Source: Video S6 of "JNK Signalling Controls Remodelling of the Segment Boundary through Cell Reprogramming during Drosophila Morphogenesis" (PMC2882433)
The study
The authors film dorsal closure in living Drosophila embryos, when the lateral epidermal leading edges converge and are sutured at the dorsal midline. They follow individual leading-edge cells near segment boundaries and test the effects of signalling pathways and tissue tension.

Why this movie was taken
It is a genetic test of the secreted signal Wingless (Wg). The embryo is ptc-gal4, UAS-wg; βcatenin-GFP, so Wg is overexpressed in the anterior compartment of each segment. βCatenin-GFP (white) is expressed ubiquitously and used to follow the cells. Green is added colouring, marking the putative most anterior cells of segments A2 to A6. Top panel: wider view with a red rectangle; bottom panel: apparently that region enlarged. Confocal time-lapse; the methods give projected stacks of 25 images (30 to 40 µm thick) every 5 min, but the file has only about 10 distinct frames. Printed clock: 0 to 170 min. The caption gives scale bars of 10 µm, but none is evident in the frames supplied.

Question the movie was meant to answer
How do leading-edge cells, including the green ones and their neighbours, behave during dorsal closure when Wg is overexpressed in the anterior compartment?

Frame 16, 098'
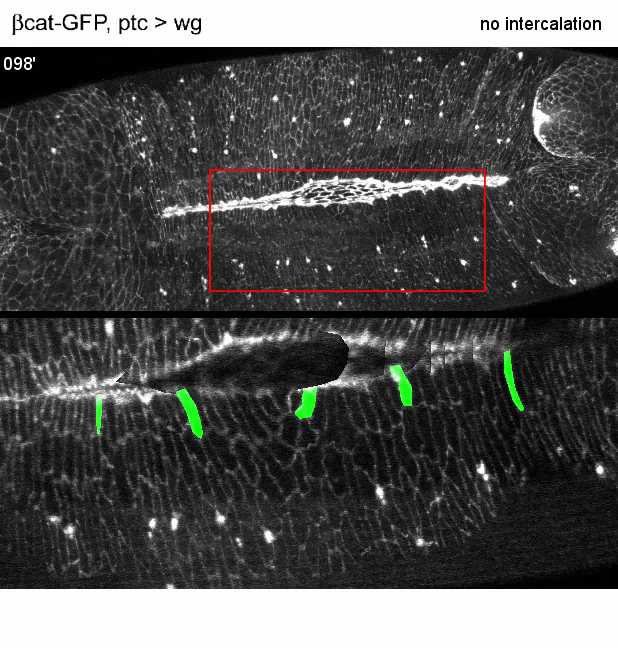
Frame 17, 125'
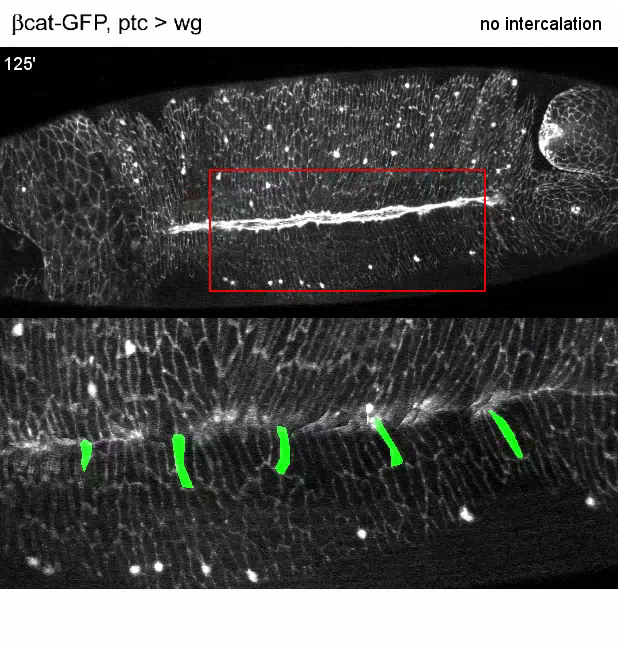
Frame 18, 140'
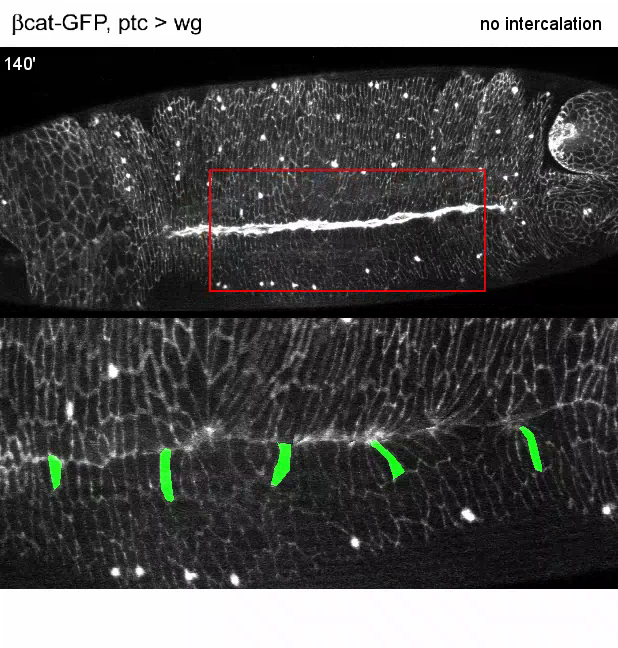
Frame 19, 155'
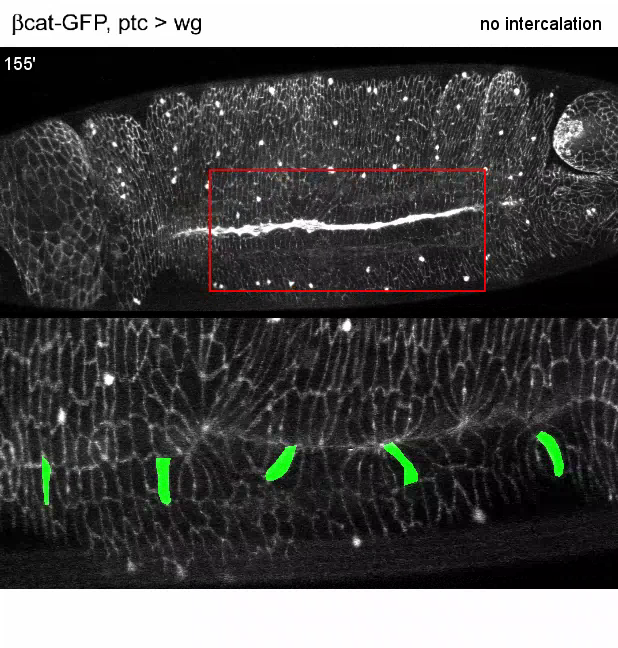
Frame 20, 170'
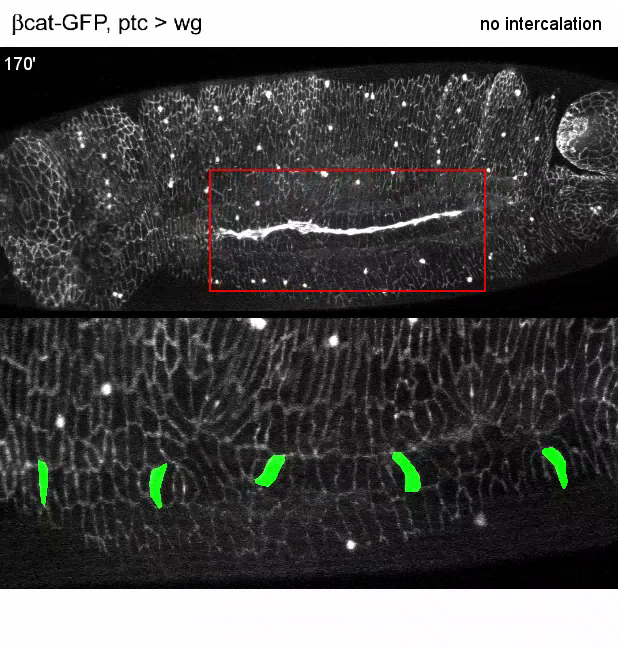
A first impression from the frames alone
The two sides deform in opposite ways across the seam, suggesting cells are not matched one to one. Far-side cells converge into foci on the seam, clearest at 140' and 155', while near-side cells bow around these places. The third and fourth marked cells lean with their dorsal ends toward each other, away from the flanking foci. At 155' the two foci lie about two segment intervals apart and fall within segments rather than at the marked boundary cells. Narrow far-side tips facing splayed near-side cells would fit a mismatch in cell number, width or register. In other work, filopodia help matching segmental identities pair at the midline, so broadened Wg could plausibly weaken this matching. Uneven tension alone is also possible.

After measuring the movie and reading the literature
Cells bunch unevenly where two skin sheets join
In one fly embryo making too much Wingless signal, cells on one side of the newly closed back seam bunch toward two points that the other side does not mirror, but the film cannot show whether any cells or segments are wrongly paired.

Whether cells or segments are wrongly paired in this movie cannot be tested: the far side carries no segment marker, and there is one ptc>wg embryo. What can be seen is narrower.

During dorsal closure the left and right epidermal edges meet and are sewn together. Here, from 140' to 170', far-side cells fan onto two points, between marked cells 2-3 and 4-5. At 155' the points lie about 2.1 segment intervals apart. Orientation confirms the first fan strongly (-32 to +28 degrees) and the second weakly at 155' and not at 140'.

The near side does the opposite at only one of the two foci. It splays around the second, but to the right of the first its cells also lean toward the seam point, with an apex slightly offset. Across the seam the leans are uncorrelated rather than opposed, and neither that correlation, nor lean scatter, nor the sharpest lean change separates this embryo from wild type. Lateral offset describes the picture better than opposite deformation.

Unequal cell number is not established. An apparent far-side excess was partly made by green paint hiding near-side membranes. With painted columns excluded, the far side still had about three more membranes at 140' and 155' and none at 170'. Wild-type frames differed by zero to six. Normal embryos often fuse with a difference of one cell in a stripe (PMC6469929), so strict one-to-one matching is not the baseline.

Wild type has a straighter seam by eye and aligned Engrailed stripes, but small fans occur there. The ptc>hep embryo, with excess intercalation, has strong fans. Fans therefore do not diagnose failed matching.

The paper reports ptc>wg as lacking reprogramming and most intercalation (Fig 5C), and I found nothing on its seam. In ptc>bskDN, which also lacks intercalation, it scores 27% of segments as pinched and 26% as shifted (Fig 4D) and relates this to improper tension release. A similar width or register mismatch, fixed in the seam, is my leading inference at about 50%. Uneven tension with correct pairing is close behind at about 40%. A filopodial or Wg-specific matching defect is untested.

What remains new is one ptc>wg embryo with two unmirrored fans, resembling a phenotype the same paper already scored in another genotype. Engrailed staining of several ptc>wg and control embryos would decide it.

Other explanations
1. Uneven tension or delayed local release with segments correctly paired: about 40%. For: bright puncta at the foci; fans start as sheared streaks at 125' and weaken by 170'; fans also occur in ptc>hep. Against: the sides are not mirrored. Tension was not measured. It may act together with the best explanation.
2. Unequal cell numbers as the cause: not established. With painted columns excluded on both sides, front-row membrane counts (mean of four non-independent depths; far/near) were 37.3/34.5, 36.3/33.3 and 34.3/34.5 at 140', 155', 170'. The far side was higher at 3 of 4 depths at 140' (equal at one), 4 of 4 at 155' and 2 of 4 at 170'. So there is a small early far-side excess that speaks for this rival. Wild type gave near/far differences as large or larger: up/down 34.8/34.5, 32.0/37.3 and 28.3/34.0 at frames 54, 58, 64. No per-segment count was possible. Differences of one cell are common in normal fusion.
3. Roll, projection or editing as the main cause: about 10%.
4. Loss of filopodial identity matching through Wg: untested; filopodia and identity are not visible.

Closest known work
Nearest: PMC2882433 (opened, source paper): pinched and shifted segments at the midline in ptc>bskDN; same lack of intercalation, different genotype, scored with a segment marker. What is left as new is only that one ptc>wg embryo shows unmirrored fans.
PMC6469929 (opened, passages): normal contralateral flanks differ in cell number and width; 46.2% of central stripe pairs still differ by one cell at fusion, and front width is adjusted. Same issue of matching; no Wg test in passages read.
PMC7665897 (opened, passages): step mutants show misaligned segment grooves and disorganised midlines; different gene.
PMC5339884 (opened, passages): cites filopodia as needed for matching; shot mutants.
PMC5344535 (opened, passages): Wg, JNK and AP crosstalk during closure; no ptc>wg seam found in passages read.

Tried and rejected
Raw counts suggested a far-side excess (21-22 against about 15-17 between foci at 140'), but green paint hides near-side membranes; excluding painted columns reduced the whole-strip excess to about three at 140' and 155' and none at 170'. The between-foci interval was not recounted after masking. Bright spots were too irregular to assign far-side segments. Lean scatter, largest lean change and across-seam correlation all failed to separate mutant from wild type. S4 was too coarse. A general rule of far-side convergence facing near-side splay failed at focus 1.

